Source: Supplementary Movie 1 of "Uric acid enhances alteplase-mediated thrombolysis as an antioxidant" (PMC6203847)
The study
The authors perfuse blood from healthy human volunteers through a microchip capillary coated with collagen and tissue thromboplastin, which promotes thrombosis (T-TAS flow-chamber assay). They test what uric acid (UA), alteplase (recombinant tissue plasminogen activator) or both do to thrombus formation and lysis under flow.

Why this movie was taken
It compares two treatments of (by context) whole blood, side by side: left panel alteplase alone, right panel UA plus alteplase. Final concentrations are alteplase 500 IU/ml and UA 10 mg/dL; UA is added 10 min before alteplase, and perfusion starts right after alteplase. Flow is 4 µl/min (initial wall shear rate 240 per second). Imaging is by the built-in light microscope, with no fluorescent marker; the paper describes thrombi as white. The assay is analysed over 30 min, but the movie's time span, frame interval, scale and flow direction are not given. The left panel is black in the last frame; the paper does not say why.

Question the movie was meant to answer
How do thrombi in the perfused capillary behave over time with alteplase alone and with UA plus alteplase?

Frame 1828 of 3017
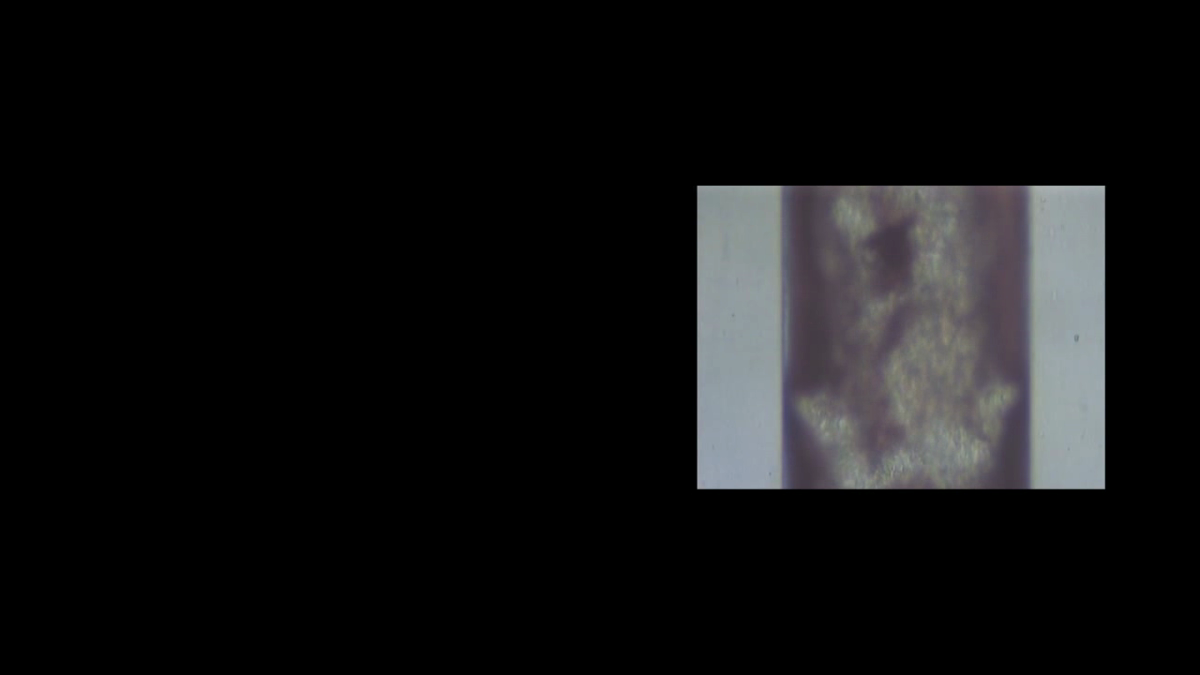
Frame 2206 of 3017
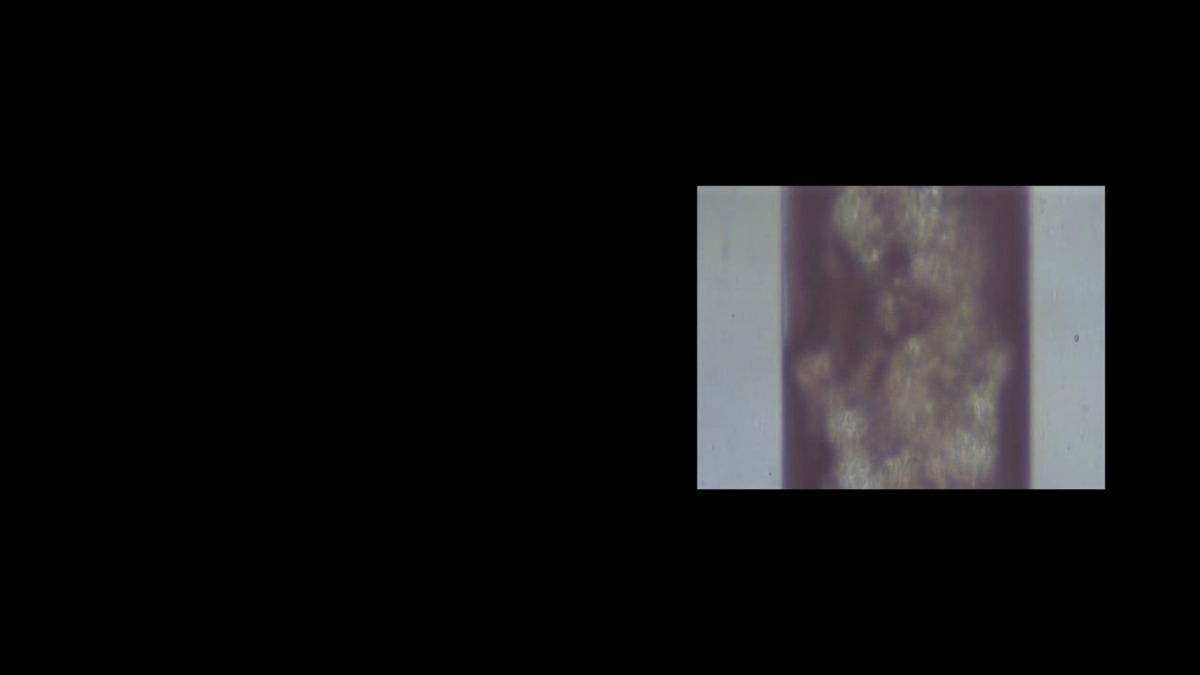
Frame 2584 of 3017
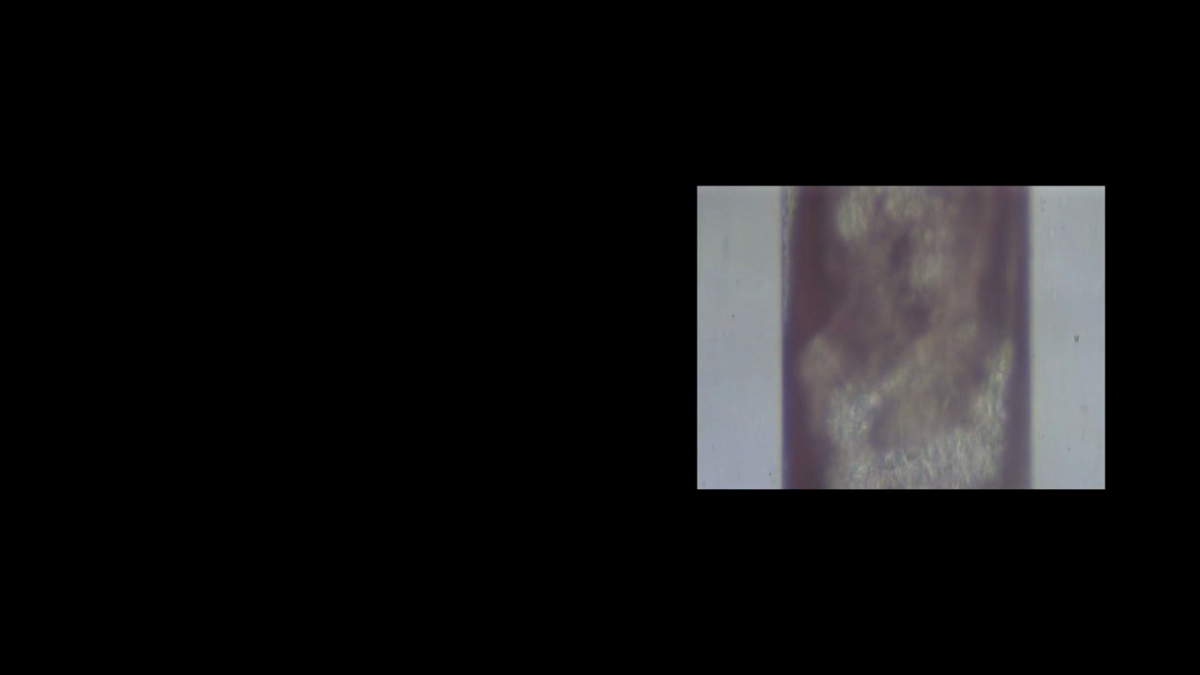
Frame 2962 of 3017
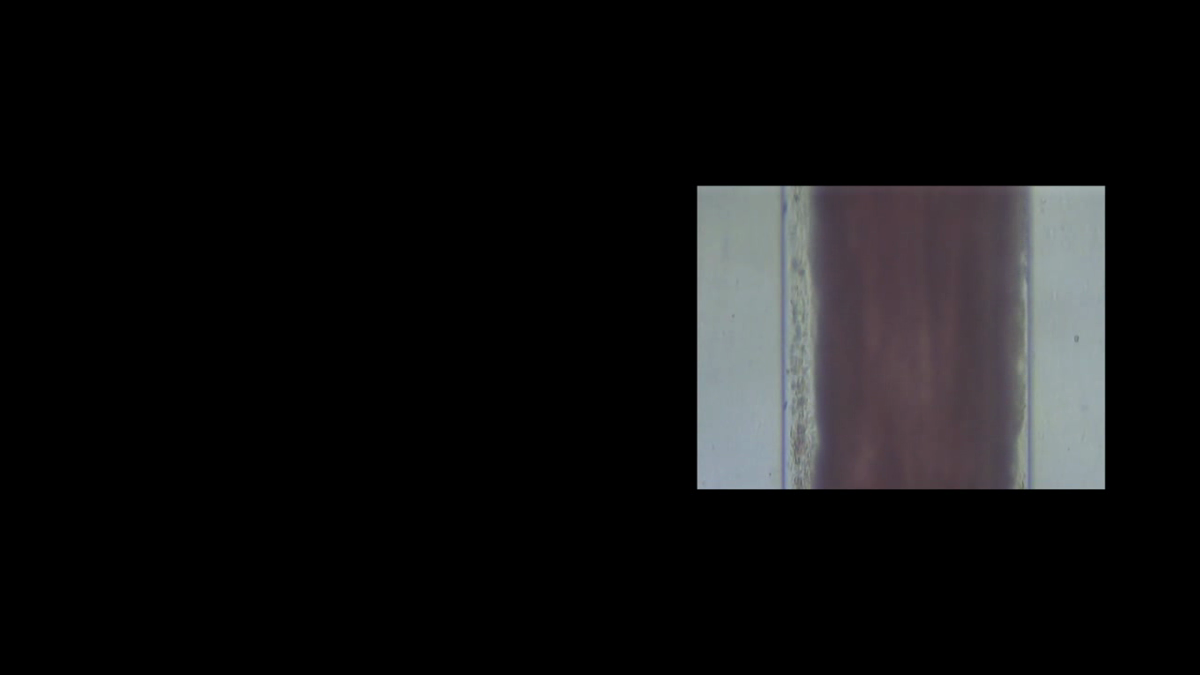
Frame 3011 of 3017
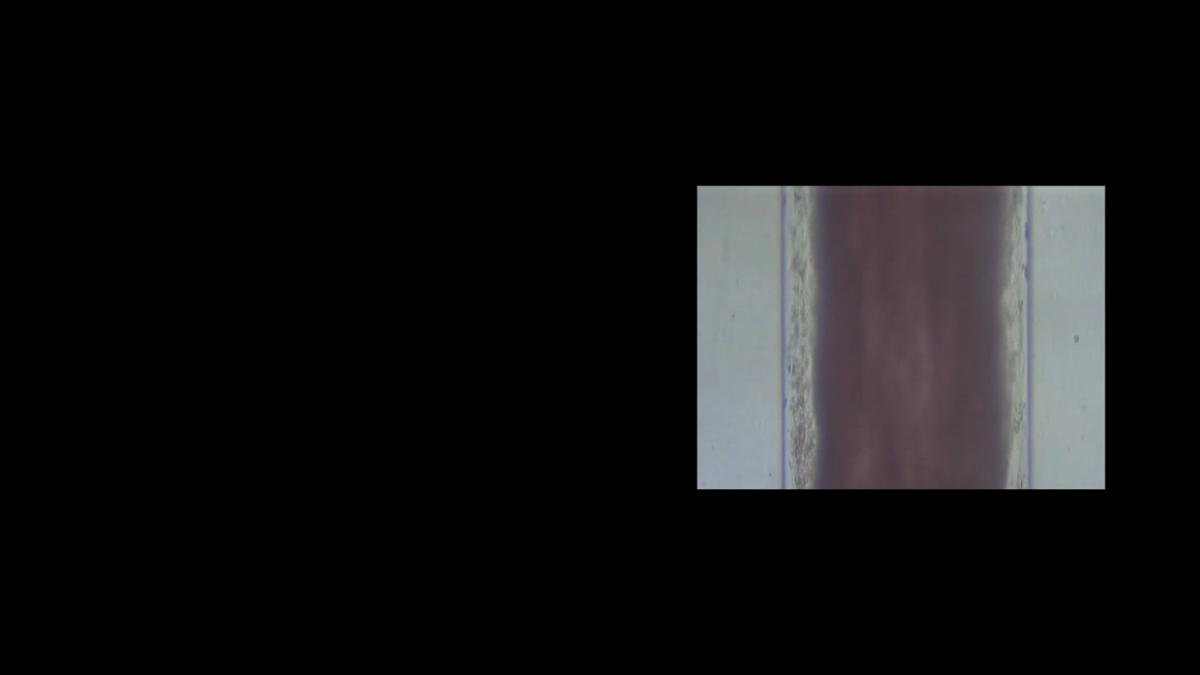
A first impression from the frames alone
The second round of thrombosis in the same capillary is wall-first, unlike its first round. In the first round, UA-side blood gave thin, stalled wall clot with early pale streaks and seeds mid-lumen (173 to 431). After clearance, the same capillary builds a substantial granular layer on one wall by 2925 to 2962 and has no clear mid-lumen aggregate by 3011, resembling the early alteplase-alone pattern. The early difference between panels is therefore not a fixed signature of UA. Surface priming, changed reagent activity or ageing of the blood could redirect deposition. The second round is seen for only about 140 frames, so later mid-lumen seeding cannot be excluded.

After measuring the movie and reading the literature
Cleared clot channel regrows wall clot much faster
In the one plug ejection filmed, clot returned to the channel walls several times sooner than it first formed, but faint stationary mid-channel streaks came back before it, so the second round was faster, not wall-first, and the paper's own curves raise doubt about which treatment this panel shows.

The title claim fails its main test. In the only clearance filmed (1 of 1), stationary mid-lumen contrast is detected at 12-24 frames, before the walls cross 0.2 at 30 and 90. Round 1 of this channel has the same order (156, then 282 and 312); the left panel is the one that goes wall first (228, then 390). Residue or an optical pattern could mimic the streak, so wall-first order for new deposit alone is not fully excluded.

The second round itself is real. A plug leaves between 2857 and 2875, and the field is then blood-filled with no measurable wall layer. The dust speck and focus are unchanged.

The robust result is speed, on 2 of 2 walls. Onset is about 2.6-9 times earlier than in round 1 at a low threshold and 5-13 times at a higher one, depending on measure. Independently of when the clock starts, growth from 0.2 to 0.5 takes 18-36 frames rather than 336-360. Onset is simultaneous in 10 of 10 bins along the left wall, against a sliding sheet. The right wall lags, then catches up.

Some evidence favours the reader. At equal wall thickness, bright seeds cover 2.3% of mid-lumen in round 1 and none in round 2, with half the contrast. But fainter structures cover 1.5% at the end of round 2, where round 1 at the same age has none, and recording stops at 138 frames, before first-round bright seeds appeared.

A primed channel is the favoured cause, but this is inference. Altered blood or flow after ejection could do the same; no pressure, velocity, label or replicate is available.

The paper does not describe regrowth. Fig 1b shows collapse and renewed pressure rise in 2 of 6 alteplase traces and no such late event in 6 UA-alteplase traces. If the file spans 30 minutes, this panel clears at 28.5 min, matching an alteplase trace collapsing near 28.3 min, while Fig 1a shows an open UA-alteplase channel at 15-16 min, when this panel is about 70% white. An edaravone paper from the same group reports 18-19 and 27-28 min. Mislabelling is not shown, but the panel should not define a UA signature.

The nearest known result is the source paper's pressure curves; what is left is the optical timing of regrowth in one channel. Searches found no direct match. Modest interest.

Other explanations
(1) Everything simply runs faster, with no spatial switch: about 75%, compatible with priming. For: same order (mid-lumen streak, then wall) in both rounds; seeds lag in round 1 too; 138-frame window. Against: at matched wall thickness round 2 has less mid-lumen contrast.
(2) Altered blood (spent tPA, activated or aged sample): about 30% as main cause. For: late in the run; both regions accelerate. Against: left and right walls differ. Not separable here.
(3) Altered flow after ejection (surge or partial upstream block): about 25% as a contributor. For: left wall well ahead of right. Against: no flow data.
(4) The early mid-lumen streak is residue or a stationary optical pattern, not new deposit: about 35%. For: present within 6-12 frames; weak 0.26 match to the pre-clearance map. Against: it grows. If true, wall-first for new deposit could still hold.
(5) Focus, white balance or splice: under 5%. Colour drifts after clearance but signals are normalised and dust is fixed and sharp.
(6) Preformed sheet sliding in: about 10%. Against: simultaneous onset in 10 of 10 row bins.

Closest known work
Nearest: PMC6203847 (source, opened): same assay; collapse followed by renewed pressure rise is plotted. Left as new: optical timing of wall and mid-lumen regrowth within one cleared field.
PMC5702421 (edaravone + alteplase, same group and method; passages opened; figures could not be viewed): occlusion at 18-19 min, thrombi dissolved within 27-28 min. Closer to this movie's inferred 18.1 and 28.5 min than the UA text; a lead on provenance, not proof. No regrowth geometry in the passages read.
PMC3908954 (passages opened): same collagen/thromboplastin chip principle; pressure tracks thrombus formation and breakdown; activation is next to the wall. No second round.
PMC8745329 (passages opened): collagen/TF thrombi; early initiation versus persistent PAR/integrin roles. No ejection.
PMC13339278 (passages opened): tPA and collagen/TF thrombi; no regrowth found.
Regrowth and re-occlusion searches found no direct match. That residual thrombus is thrombogenic is general knowledge, not tested here.

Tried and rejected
Focus change (dust contrast constant); chip swap or splice at clearance; regrowth at first-round seed positions (r 0.05-0.25); sliding wall sheet. Strict wall-first order was tested at several thresholds and rejected. My own first statement that mid-lumen seed area is 0.00% was threshold- and background-dependent and is narrowed to bright seeds. Positive control: the same measures find round-1 seeds from about 320-350 frames; negative control: 0.00% at 138 frames in round 1 and in the left panel.

